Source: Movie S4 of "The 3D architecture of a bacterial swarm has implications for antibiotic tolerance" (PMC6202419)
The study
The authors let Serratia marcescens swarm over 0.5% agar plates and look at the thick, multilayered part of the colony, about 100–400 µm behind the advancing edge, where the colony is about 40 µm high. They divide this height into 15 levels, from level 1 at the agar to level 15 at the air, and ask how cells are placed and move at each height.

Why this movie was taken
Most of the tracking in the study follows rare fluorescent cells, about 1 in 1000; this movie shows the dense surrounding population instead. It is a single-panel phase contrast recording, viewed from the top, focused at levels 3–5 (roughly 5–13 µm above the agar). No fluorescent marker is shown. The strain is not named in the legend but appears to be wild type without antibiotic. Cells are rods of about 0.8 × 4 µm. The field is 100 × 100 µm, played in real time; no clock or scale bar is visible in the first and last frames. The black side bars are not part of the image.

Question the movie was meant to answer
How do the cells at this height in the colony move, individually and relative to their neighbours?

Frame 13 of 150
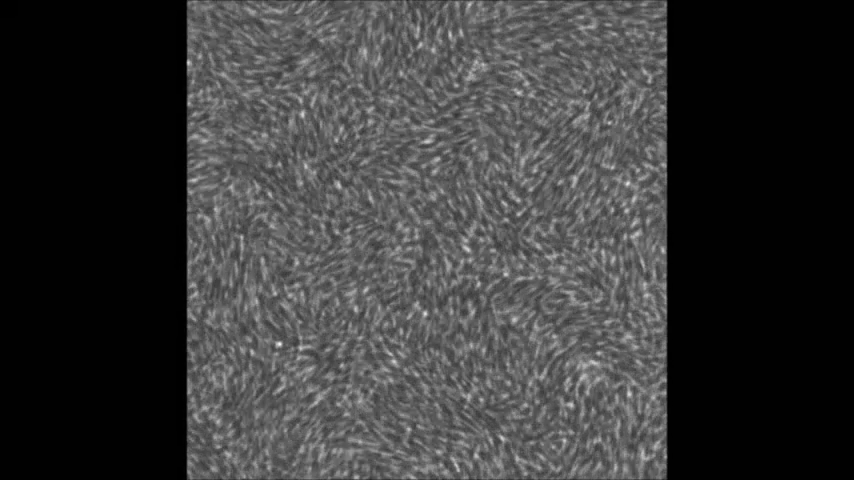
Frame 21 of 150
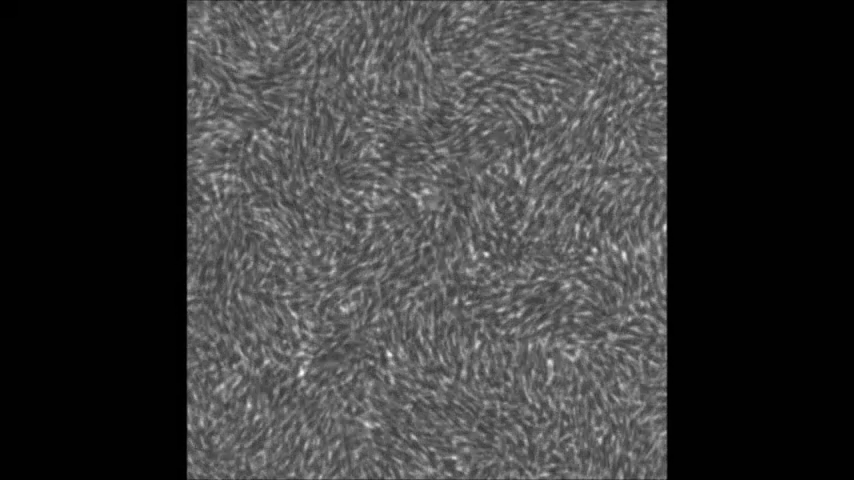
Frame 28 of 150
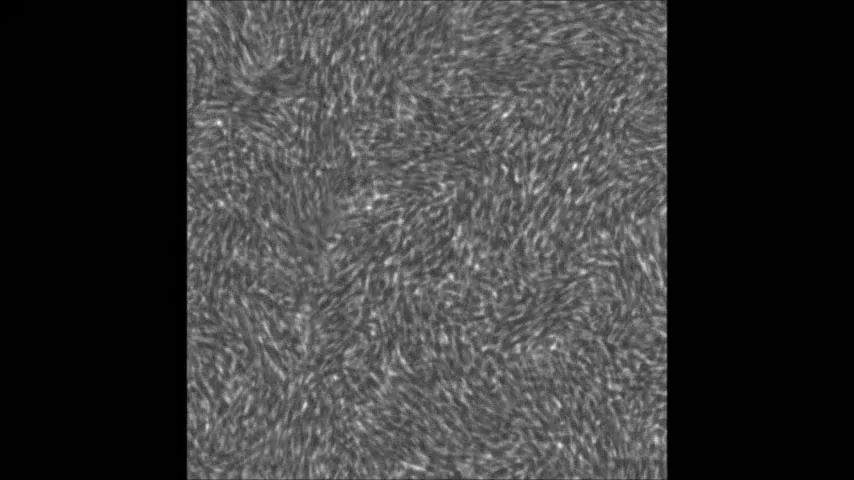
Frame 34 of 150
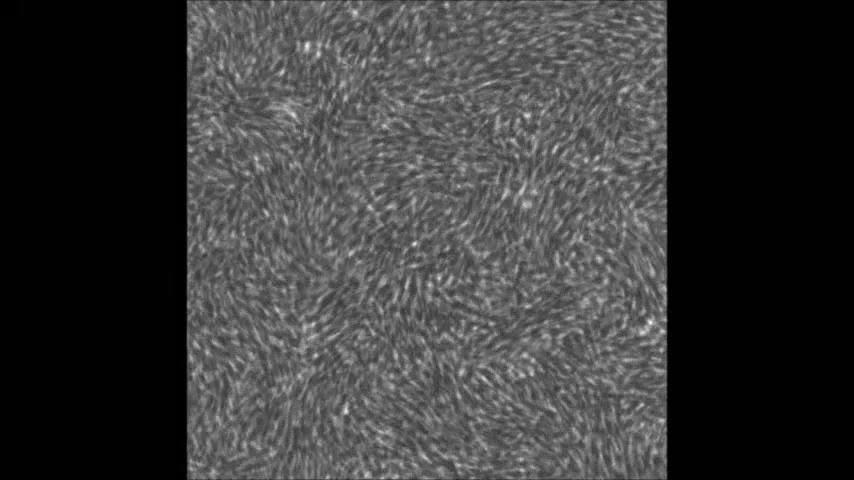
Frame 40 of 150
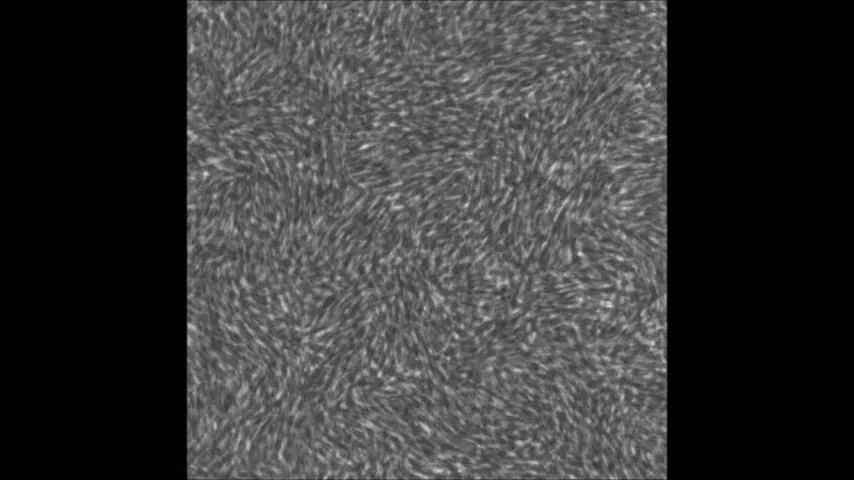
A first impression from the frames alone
Packed rods travel obliquely to their own long axes, so alignment does not give swimming direction. Frames: the gently slanted band keeps its axis to frame 63 while its members move inward at 30-45 degrees, later about 50 degrees, to that axis; far-side cells stream almost along theirs. The notes give a median angle of about 34 degrees, where 45 would mean no relation. Established: an isolated flagellated rod swims close to its long axis. Inference: in this low layer, flow generated by neighbours or adjacent levels may outweigh each rod's own thrust. The alternative is optical: texture and motion may come partly from different overlying layers.

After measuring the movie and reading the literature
Crowded swarm patches drift sideways where rods bend
In one short movie of a dense bacterial swarm, the visible texture of packed rods drifts about 36 degrees off the rods' long axes, more so where the alignment curves, but whether single cells at that depth do the same could not be tested.

Two tests the claim needs cannot be run here: no single cell at levels 3-5 shows its axis, and there are no immotile cells or beads to report flow. What follows concerns the texture of one 5-second movie.

When rods in a crowd point one way, do they travel that way? At patch level, not closely. After removing duplicated frames, patches drift at a median 36 degrees to the local axis (20,371 windows), against 44-45 for shuffled axes. Rod-sized templates give 37 (2,105 spots). The measurement is sound: real texture moved along its axis reads 8 degrees, and motion imposed at 35 reads 38. In frames 48-79 medians are near 29-35, with along-axis streams alongside. The commonest angle is still near zero, and fast ordered patches fall to 22.

"Rods travel obliquely" goes further than this. Labelled cells near the agar in Movie S2 move at a median 12.9 degrees to their axes (162 detections, 42 tracks), and about 10 when fast. Yet 24% exceed 30 degrees, and the 27 slow detections have a median of 34. They also lie lower than levels 3-5. The texture drifts at about 8 um/s (frame rate assumed), while tracked cells at these levels average 40-45 um/s in plane, so it is not a record of individual swimmers.

What goes with the sideways drift? Curvature of the alignment. Across-axis velocity correlates with minus the divergence of the axis tensor at 0.44-0.68 depending on smoothing, against nulls below 0.04; the full-vector sign holds in 99 of 99 frame pairs, which are not independent. The median angle rises from 25 to 49 degrees with bend, though poorly defined axes near defects may add to this. Bend is a loose guide: velocity still deviates 37-45 degrees from the predicted direction.

This is the sign expected if rods push outward along their axes. Flow folding the axis would give the same sign. Timing is mixed: earlier flow correlates slightly better at 1-3 frames, later flow better at 12-20. Causation is therefore untested. Strong balanced counter-streaming is unlikely; unequal streams and mixing of optical layers remain possible.

In the text and figures examined, the source paper uses S4 only as intense collective motion and plots no body axes. Active-nematic flow is published for a thinner B. subtilis swarm, and motile cells misaligned with flow are reviewed. What is left as new is the deep S. marcescens setting. Labelled motile and immotile cells at levels 3-5, optically sectioned, would decide.

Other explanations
1. Optical mixing of heights (about 20%): for, phase contrast integrates depth, and texture drifts at a median 8 um/s (frame rate assumed) while tracked cells at levels 3-5 average about 40-45 um/s in xy and 34-38 in z. Against (inference): unrelated layers should not yield the bend correlation; in a 7 um B. subtilis swarm the layers share axis and flow. Not excluded.
2. Passive folding of the axis by flow (about 10% as the whole account of the bend link): same sign, and mixed lags. It would not itself explain what drives the flow.
3. Counter-streaming rods whose thrust cancels (about 10%): for, a balanced mixture reads 30.1 deg, and along-axis decay in S4 (0.823 to 0.576) is a little steeper than the no-stream control (0.799 to 0.639). Against: that mixture moves only 0.3 px against 2.0 real, and +/-3 px streams decay to 0.362. Unequal mixtures were not tested.
4. Each rod itself slides sideways (about 5%): against, S2 medians of 7-13 deg. For: 24% of S2 detections exceed 30 deg and the slow ones are at 31-34 deg (20-27 detections, aspect >1.5), and these cells lie near the agar, not at levels 3-5.
5. Measurement noise or aperture problem: rejected as the sole cause, though it inflates slow windows (14.0 deg in the along-axis control).

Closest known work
Nearest: PMC11135144 (opened): multilayered B. subtilis swarm about 7 um thick; axis and velocity fields, mean flow around half-integer defects, extensile active stress, strongly coupled layers. Same: collective flow set by the axis field. Differs: species, thickness, fluorescence; no velocity-axis angle distribution in the passages read. It cites Li et al. for defects in 2-3 layer S. marcescens swarms (not opened). Left as new: the same kind of link in the interior of an about 40 um S. marcescens swarm, in one movie.
PMC6419441 (opened): review of Ryan, Ariel and Be'er 2016 (original not found, not opened): motile labelled cells may move differently from, or be misaligned with, the local flow; immotile cells follow it. Differs: single cells against flow, not patch drift against axis.
PMC6202419 (source, opened): 3D tracking without body axes.
PMC6104062 (review): search hit only, not opened.

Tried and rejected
Synthetic rod images did not match packing or displacement, so real texture was warped instead. First S2 axis measurements were contaminated by ring arcs and image-edge detections; replaced by filtered cells. S1 velocimetry was not decisive. The k-space test showed at most a small extra along-axis spread. S6 had too few moving elongated detections. The lag test gave mixed timing and does not establish that bend leads flow.

